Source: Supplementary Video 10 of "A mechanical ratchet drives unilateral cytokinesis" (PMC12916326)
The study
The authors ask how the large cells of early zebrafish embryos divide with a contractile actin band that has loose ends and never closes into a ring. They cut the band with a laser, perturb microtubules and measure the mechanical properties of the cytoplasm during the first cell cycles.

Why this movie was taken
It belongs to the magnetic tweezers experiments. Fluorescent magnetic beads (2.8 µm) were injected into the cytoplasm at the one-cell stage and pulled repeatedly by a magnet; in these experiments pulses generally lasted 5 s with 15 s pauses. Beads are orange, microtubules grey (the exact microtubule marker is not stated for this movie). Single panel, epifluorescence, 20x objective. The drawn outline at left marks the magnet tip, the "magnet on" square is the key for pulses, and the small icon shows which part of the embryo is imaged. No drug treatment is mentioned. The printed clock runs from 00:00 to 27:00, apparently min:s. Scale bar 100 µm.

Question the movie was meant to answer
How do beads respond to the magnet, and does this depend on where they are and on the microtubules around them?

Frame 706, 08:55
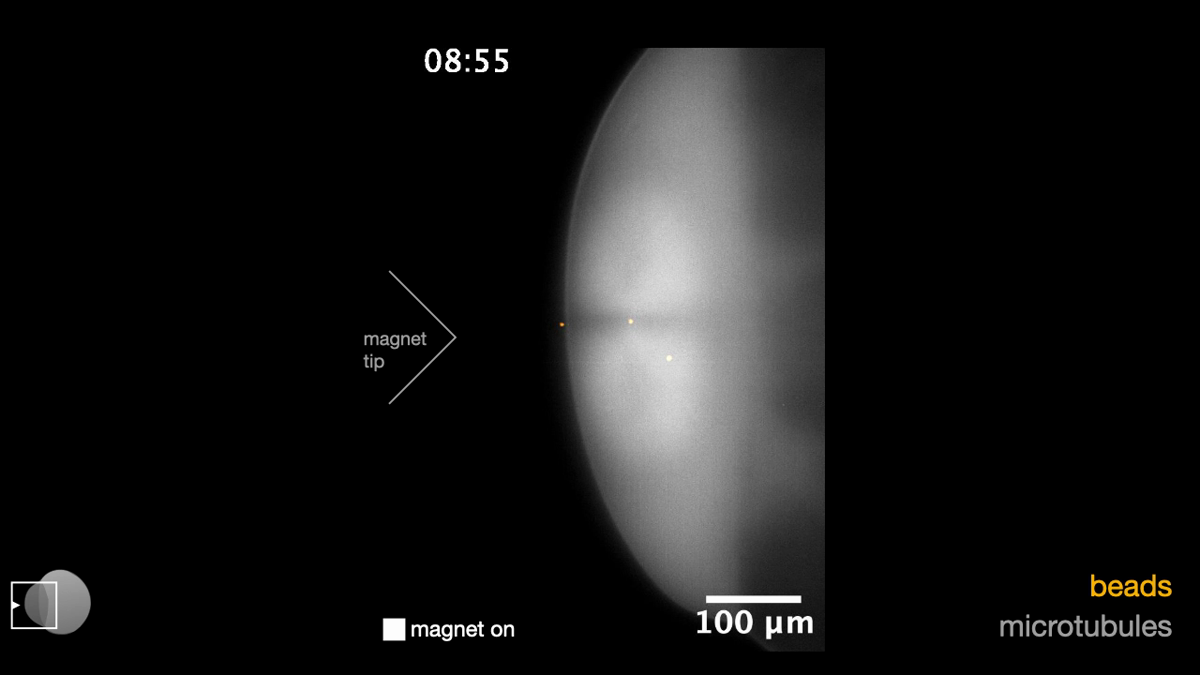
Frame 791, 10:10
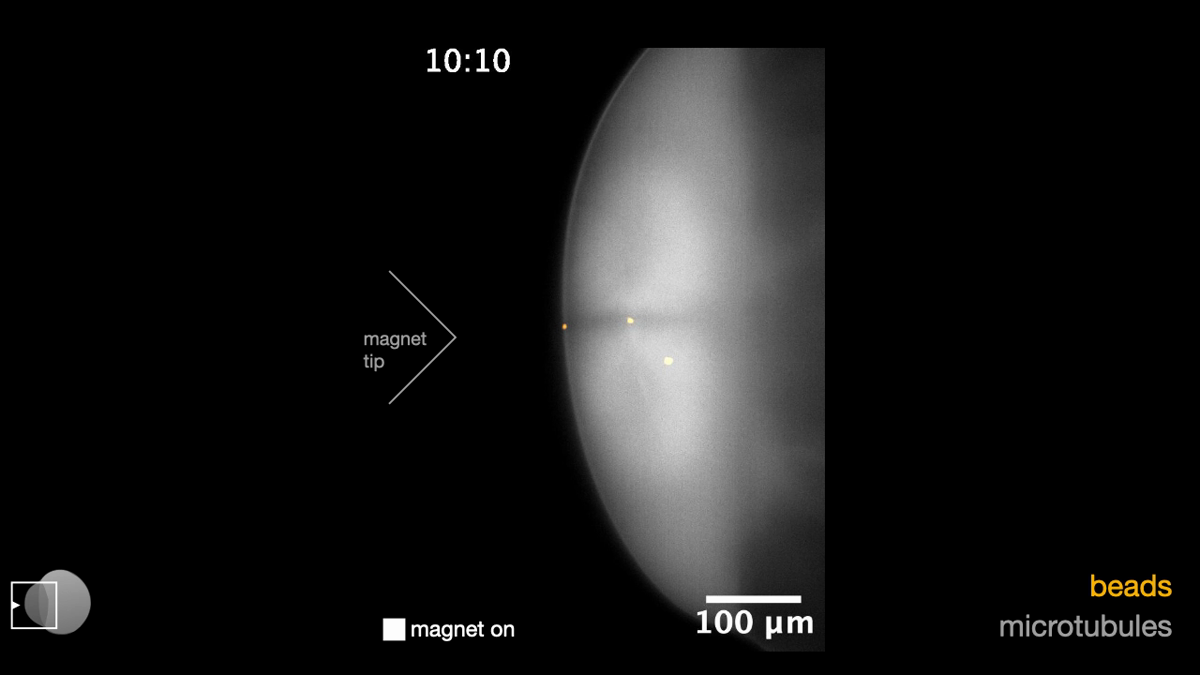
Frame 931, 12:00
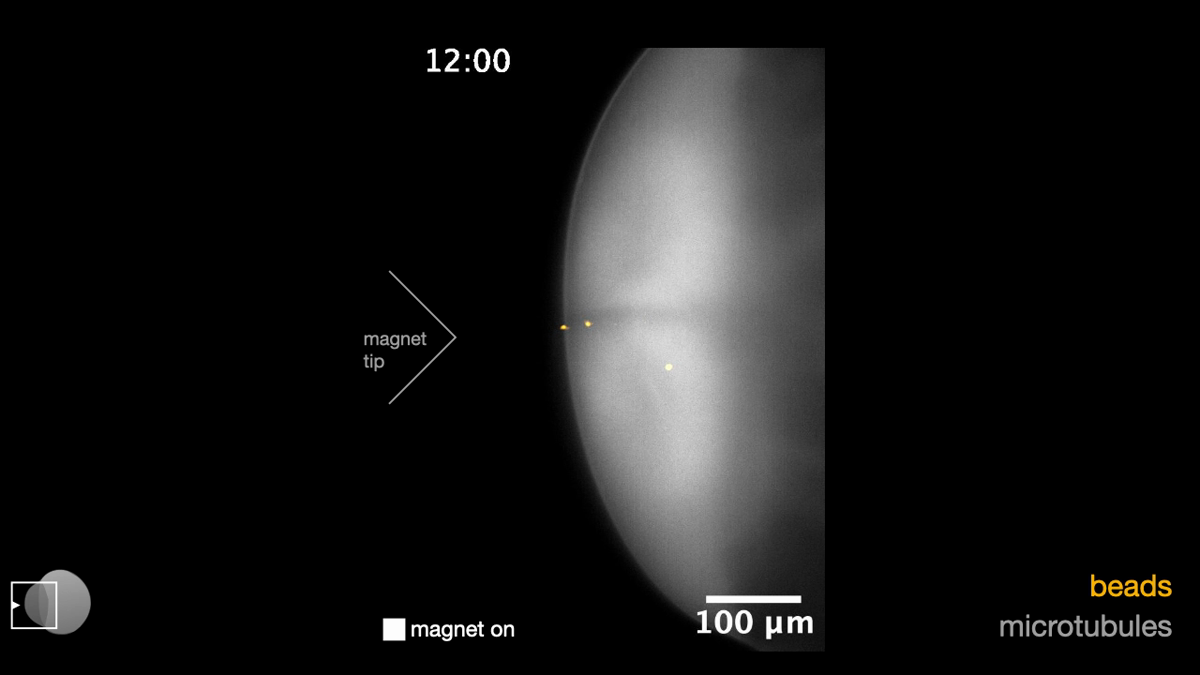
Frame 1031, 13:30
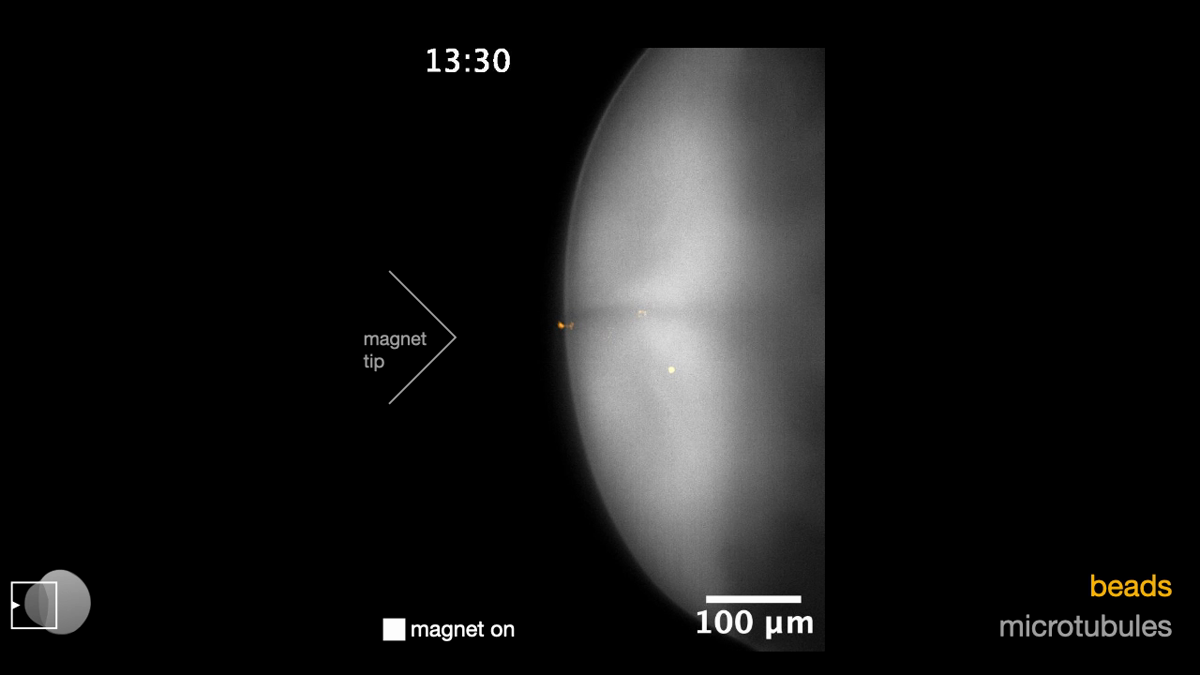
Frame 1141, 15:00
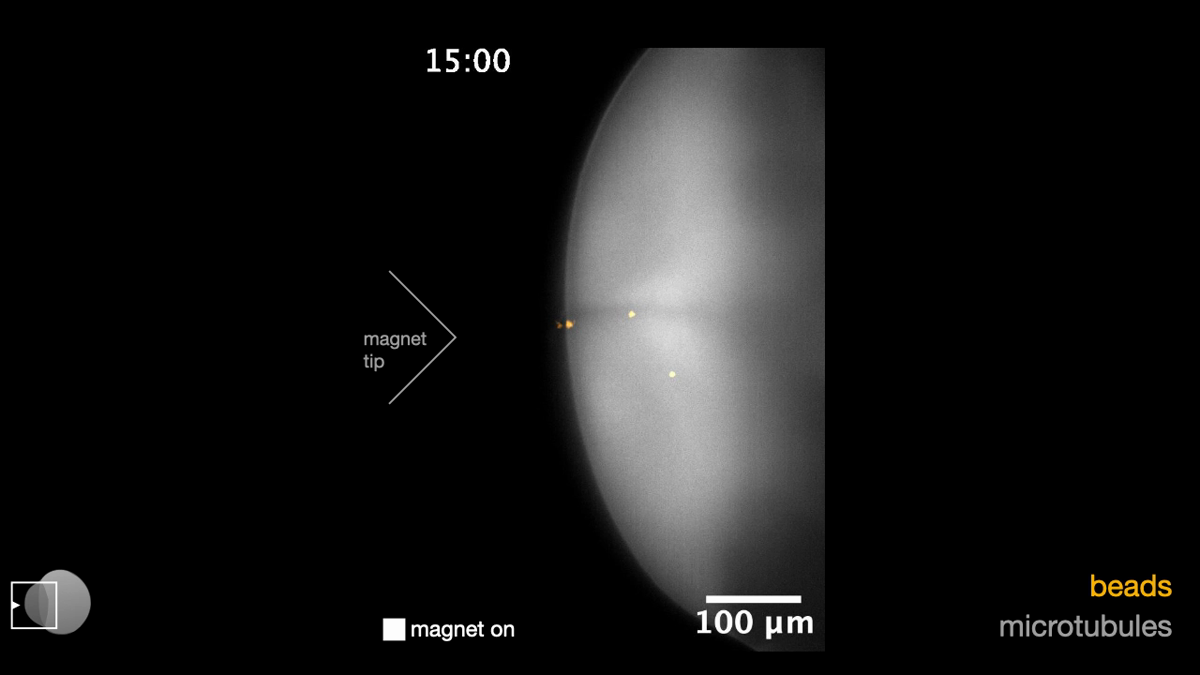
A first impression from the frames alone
The aster bead's retreat does not scale with how far it was pulled, so it looks like flow rather than recoil. Seen: in magnet-off periods the bead retreats from the magnet by about 2-5 µm whether the preceding gain was about 5 µm (10:25), 1 µm (12:20), 3-5 µm (14:25, 16:15), 17 µm (18:15) or 50 µm (20:25), and it does so slowly over tens of seconds. Established: elastic recoil should scale with stored displacement and usually begins fast. Inference: much of the apparent recoil is probably a slow inward cytoplasmic flow of roughly 1-3 µm/min. An uncorrected fit could mistake this for elasticity of the aster.

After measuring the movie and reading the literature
Bead's slow retreat is mostly cytoplasm drift
In this one embryo, a magnetic bead pulled through the dividing egg slides back after each interphase pull partly because the cytoplasm is slowly drifting inward, on top of a small early recoil that does not grow with how far the bead was pulled; the authors already describe and subtract such drift.

The question is whether a magnetic bead in a microtubule aster springs back after each pull or is carried back by moving cytoplasm. No unpulled tracer lies beside it, so flow is inferred, from one bead in one embryo.

The reader is right that the retreat does not follow the pull. Pulls of 5.0, 1.6, 3.1, 5.7, 19.1, 49.9 and 41.3 µm were followed by retreats of 5.8, 6.4, 3.6, 3.7, 3.3, 1.6 and 0.7 µm. In 3 of 7 pauses the bead ended further from the magnet than it began, by a wide margin once; passive recoil cannot do that. Retreat follows the steady drift late in the pause, which falls from 1.8-3.9 µm/min to about zero as the asters fade.

Support: the microtubule pattern beside the bead moves inward during the pulls as well as after them, so release does not trigger it, and the edge hardly moves. In one unpulled embryo, mid-depth cytoplasm moves away from the animal pole at about 1.3-3.4 µm/min until about 13 min on its clock.

Against: pattern motion includes aster growth and disagrees with the bead in places; at one pulse the bead moved outward while the pattern moved inward, and a gap bead moved outward against its surroundings. Earlier pauses drifted outward or changed sign. Shallow cytoplasm in Video 14 moved little and its last intervals are noisy.

The reader goes too far in two ways. An early recoil of about 1-3 µm exists in 8 of 8 pulses from frame 657; sham releases in the same pauses average 0.1 µm. It was not detected in two earlier pulses, and its size depends on where release is placed. And recoil need not scale with distance in a material that creeps: the authors' model stores only force over stiffness, about 1-2 µm by my rough reading.

The warning about uncorrected fits is already answered. Methods says flows moved the beads and were subtracted; in review the authors call recovery noisy and subject to flows. Coherent aster flow is described in frog extract and medaka.

The displayed 30 s pulses and 90 s pauses differ from the 5 s/15 s protocol, so raw retreat here says little about their corrected fits, and 5 s sampling cannot test their 1 s relaxation. What is left as new is small: the direction and stage of the drift in this embryo. Its cause is untested.

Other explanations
1. Pure flow, no recoil. For: retreat follows drift; no recoil detected at 225 and 513. Against: early part in 8 of 8 pulses from 657, above sham. About 5%.
2. Pure elastic or slow viscoelastic recoil of the bead. For: it opposes the pull. Against: retreat above gain in 3 of 7 (clearly in 1); inverse trend; inward pattern motion already during the pull. About 5%.
3. Whole-aster rebound or memory of earlier pulses. For: could exceed the last gain. Against: pattern moves inward during pulls as well as pauses; an unpulled embryo drifts the same way. Not fully excluded, about 8%.
4. Whole-embryo or stage drift. Edge changes of at most about 0.6 µm exclude it in the 7 pauses, not at 657, where the edge moved about 2 µm. Under 2%.
5. Residual magnetism: wrong direction for the aster bead; untested for gap beads drifting outward at 2.6-2.7 µm/min.

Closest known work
PMC12916326 (source; opened): the nearest; states the same confound and subtracts it. Left over: direction and stage of the drift for this bead, and its per-pulse size.
PMC13640693 (preprint; passages opened): passive beads in frog extract move with asters away from the midplane at about 5 µm/min, with inward flow along the midplane, also in medaka; cites similar rates in zebrafish. No pulled-bead recovery compared with flow in the passages read.
PMC7759381 (passages opened): asters, organelles and cytosol move together as a gel in frog extract; no magnetic pulling in passages read.
PMC12979205 (passages opened): asters partition zebrafish cytoplasm; no bead recovery in passages read.

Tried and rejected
Correction to my first version: Video 14's drift stops at about 13 min on its own clock (frame 205), not 17-18 min, about when spindles appear (14-16 min); intervals after 15 min scatter in both directions and are unreliable. I no longer claim matched timing between embryos.
Edge motion as the cause: rejected for the 7 pauses. Recoil proportional to gain: not found. Pattern matching as a strict flow measure: mixed with aster growth and disagrees with beads in places; support only. Gap and cortical beads as tracers: they differ in direction and merge at the cortex. Video 5 granules: median shifts -0.9 to +1.5 px/min, near resolution, scale bar not measured. First fit failed on array length, redone.

